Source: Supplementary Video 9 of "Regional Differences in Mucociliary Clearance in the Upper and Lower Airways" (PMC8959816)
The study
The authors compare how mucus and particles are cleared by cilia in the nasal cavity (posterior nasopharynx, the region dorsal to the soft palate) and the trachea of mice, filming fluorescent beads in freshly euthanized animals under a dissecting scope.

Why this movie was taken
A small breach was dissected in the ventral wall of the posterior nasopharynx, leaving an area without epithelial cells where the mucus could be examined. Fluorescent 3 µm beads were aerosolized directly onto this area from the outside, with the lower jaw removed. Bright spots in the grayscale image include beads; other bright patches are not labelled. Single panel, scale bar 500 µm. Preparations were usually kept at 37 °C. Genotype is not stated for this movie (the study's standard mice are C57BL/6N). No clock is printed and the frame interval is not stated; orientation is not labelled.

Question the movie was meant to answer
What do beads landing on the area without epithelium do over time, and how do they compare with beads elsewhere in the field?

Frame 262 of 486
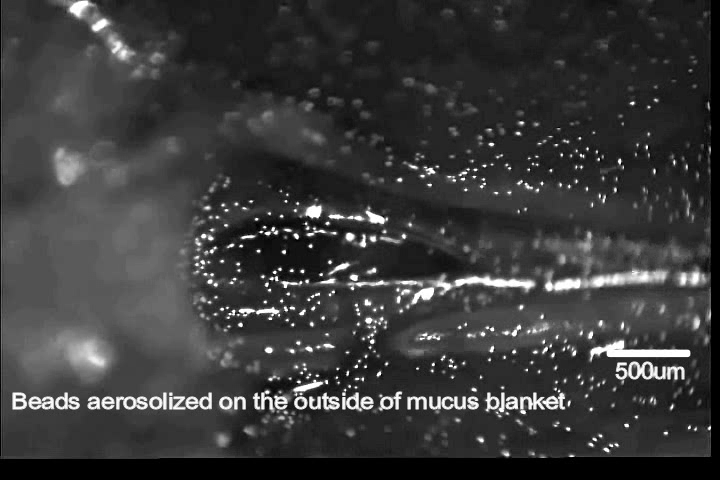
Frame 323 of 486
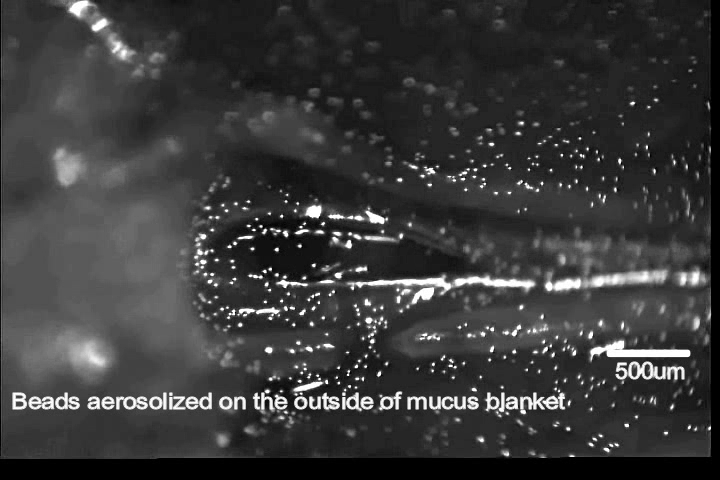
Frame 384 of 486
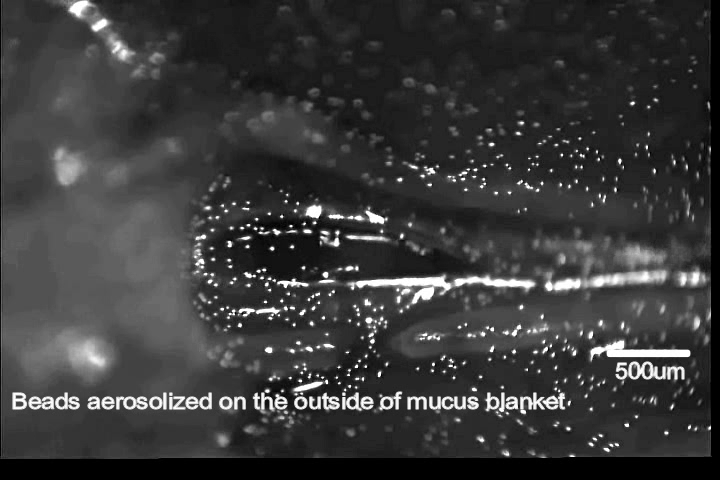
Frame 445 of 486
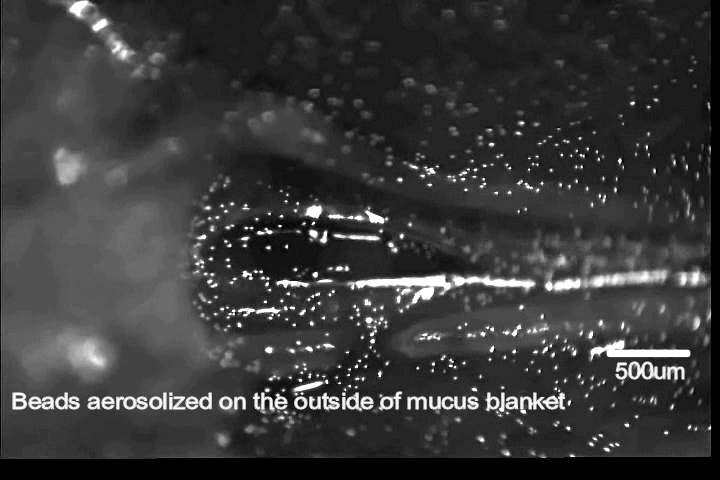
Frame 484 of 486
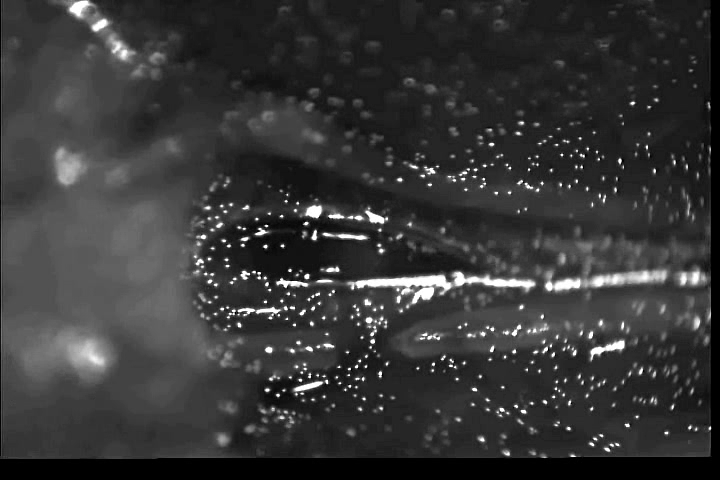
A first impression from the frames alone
A diffuse mass slides toward the breach about ten times faster than the exposed mucus film. Frames: a diffuse bright mass slides about 350 µm by 384, about 600 µm more by 445 and its leading part about 250 µm more by 484. It changes shape, then dims and thins into a band, passing blurred spots that stay still. It heads the same way as the film in the gap, but much faster. Inference: it may be a bolus of bead-laden mucus carried by cilia inside the intact nasopharynx and seen through the thin ventral wall, while the exposed film lags because it is far from cilia or held at its downstream end. The system would then have two transport speeds in series, and mucus should pile up, dive or bypass where they meet. Late mist or a moving reflection is less likely given the long one-way path, but is not excluded.

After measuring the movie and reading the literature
Bright clump outruns exposed mucus film ahead
In one movie of a freshly killed mouse's nasal airway, one blurred bright clump slid along the still-covered passage faster than all 56 moving features tracked on the mucus film over a cut opening ahead, about ten times faster than the middle one, though film features near the entrance moved at in-between speeds.

What could not be tested comes first: these files do not show how deep the mass lies, whether cilia drive it, or what it contains. This is one mass, in one movie, without a clock.

When a hole is cut in the floor of a mouse's nasopharynx, a film of mucus stays stretched across it, and beads dropped on the film creep leftward. Late in the movie a blurred bright mass appears in the still-covered passage to the right and slides toward the hole.

The mass is real. It travels about 1.2 mm one way over 128 frames, averaging 1.5 px/frame with uneven speed. The field drifts by no more than 0.1 px, the sharpest surface spots stay still as it passes, and neighbouring tissue keeps its brightness. Of 56 moving film tracks in the same period, none is as fast; 48 are at least five times slower and 27 at least ten times slower. So 'ten times' describes the median of the film, not the whole film.

The best reading is material carried inside the passage and seen through the thin wall, the same window the authors use to watch beads (Supplementary Figure 1). Its confinement to the covered strip and the fixed surface spots favour this. Earlier motion in the strip is weak: about two streaks have a clear leftward direction. Airborne beads behave differently, being sharp, faster and braking to a stop. A moving reflection fits poorly but is not excluded.

The larger proposal, two transport speeds in series, is not shown. Film speed rises smoothly toward the entrance, from 0.05 through 0.17 to 0.27 px/frame, with single spots up to 1.0. In the authors' intact preparation, beads also slow along the same axis, from 0.84 to 0.24. One continuous slowing may explain much of the contrast. Against that, a few spots near the tip move at only 0.24-0.26 as the front arrives. The film also slows late, then partly recovers. The mass fades before the gap, so pile-up or bypass was not seen. None of three other movies could test a repeat.

The paper reports similar average film and intact speeds (Figure 5; text), and the passages read do not mention this mass. One movie cannot overturn that average. The nearest parallel opened is piglet trachea, where mucus bundles lag bead-marked liquid. What is new is a single within-animal example in mouse nasopharynx. Separate labels inside and outside, with focus through the wall, would settle it.

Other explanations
1) Moving reflection or fluid ripple (about 15%). For: glare on the film edge grows and shifts here; the same group notes reflection artefacts in Rogers 2018. Against: 1.2 mm one-way path with changing lobes; the adjacent bright strand is steady (149-150). Not excluded.
2) Airborne clump (about 8%). For: airborne beads drift left late in the movie (x 709 to 505, frames 249-300). Against: they are sharp, start several times faster and stop on landing.
3) Lamp change or drift (about 1%): excluded by controls.
Rivals for the speed difference, given a luminal mass:
4) One continuous slowing with position, from geometry or depth (about 55%). For: film gradient, intact Video 1 gradient, the mass itself slows. Against: tracks at x 480-489 move only 0.24-0.26 while the mass front reaches x~490 at about 1.1; these may sit on the cut edge.
5) Film drying, decline after death or tethering (about 35%, may coexist). For: film medians at x 300-350 fall from 0.30 (frames 180-300) to 0.14 (360-420), and the authors suspect drying in Video 8. Against: they partly recover to 0.19 in 420-480, and the film was already slower than the later mass.

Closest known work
Nearest opened: PMC8959816 (source): same preparation, film crosses a breach at a similar mean rate; lacks the paired comparison in one animal.
PMC5596833 (opened): piglet trachea, mucus bundles slower than bead-marked surface liquid ('10-times slower' in highlights; 0.3 against about 1 mm/min measured), attributed to MUC5AC anchoring. Same: two transport speeds in one airway. Differs: species, glands, side-by-side components, no breach.
PMC6170422 (opened): mouse trachea, mobile and immobile bead rafts in one field, and reflection artefacts.
PMC10661087 (not opened; abstract): bundled strands sticking to MUC5AC threads.
Left as new: one within-animal example of faster motion upstream of a mucus-bridged breach in mouse nasopharynx.

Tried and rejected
Drift and lamp change rejected. Fast motion beneath the film in the dark gap: no consistent signal in rows y 254-272 beyond -0.2 to -0.6 features, but nothing bright is there, so uninformative. Speed by position of the mass: bins dominated by shape change and leftover spots, unusable. Steady leftward background motion before the mass: narrowed, because only about two weak streaks have a clear direction and one sub-window gave rightward motion; frames 250-300 are contaminated by an airborne bead. Sharp junction: came out against, because film speed grades toward the entrance. Video 8 first search returned NaN from a windowing error; rerun gave mostly -0.25 to -0.45 px/frame, no clear slowing along the breach, with two weak windows of rightward sign. Video 2 overall median contaminated by static beads; moving beads mostly -0.13 to -0.32. Searches found no report of this contrast in nasopharynx.

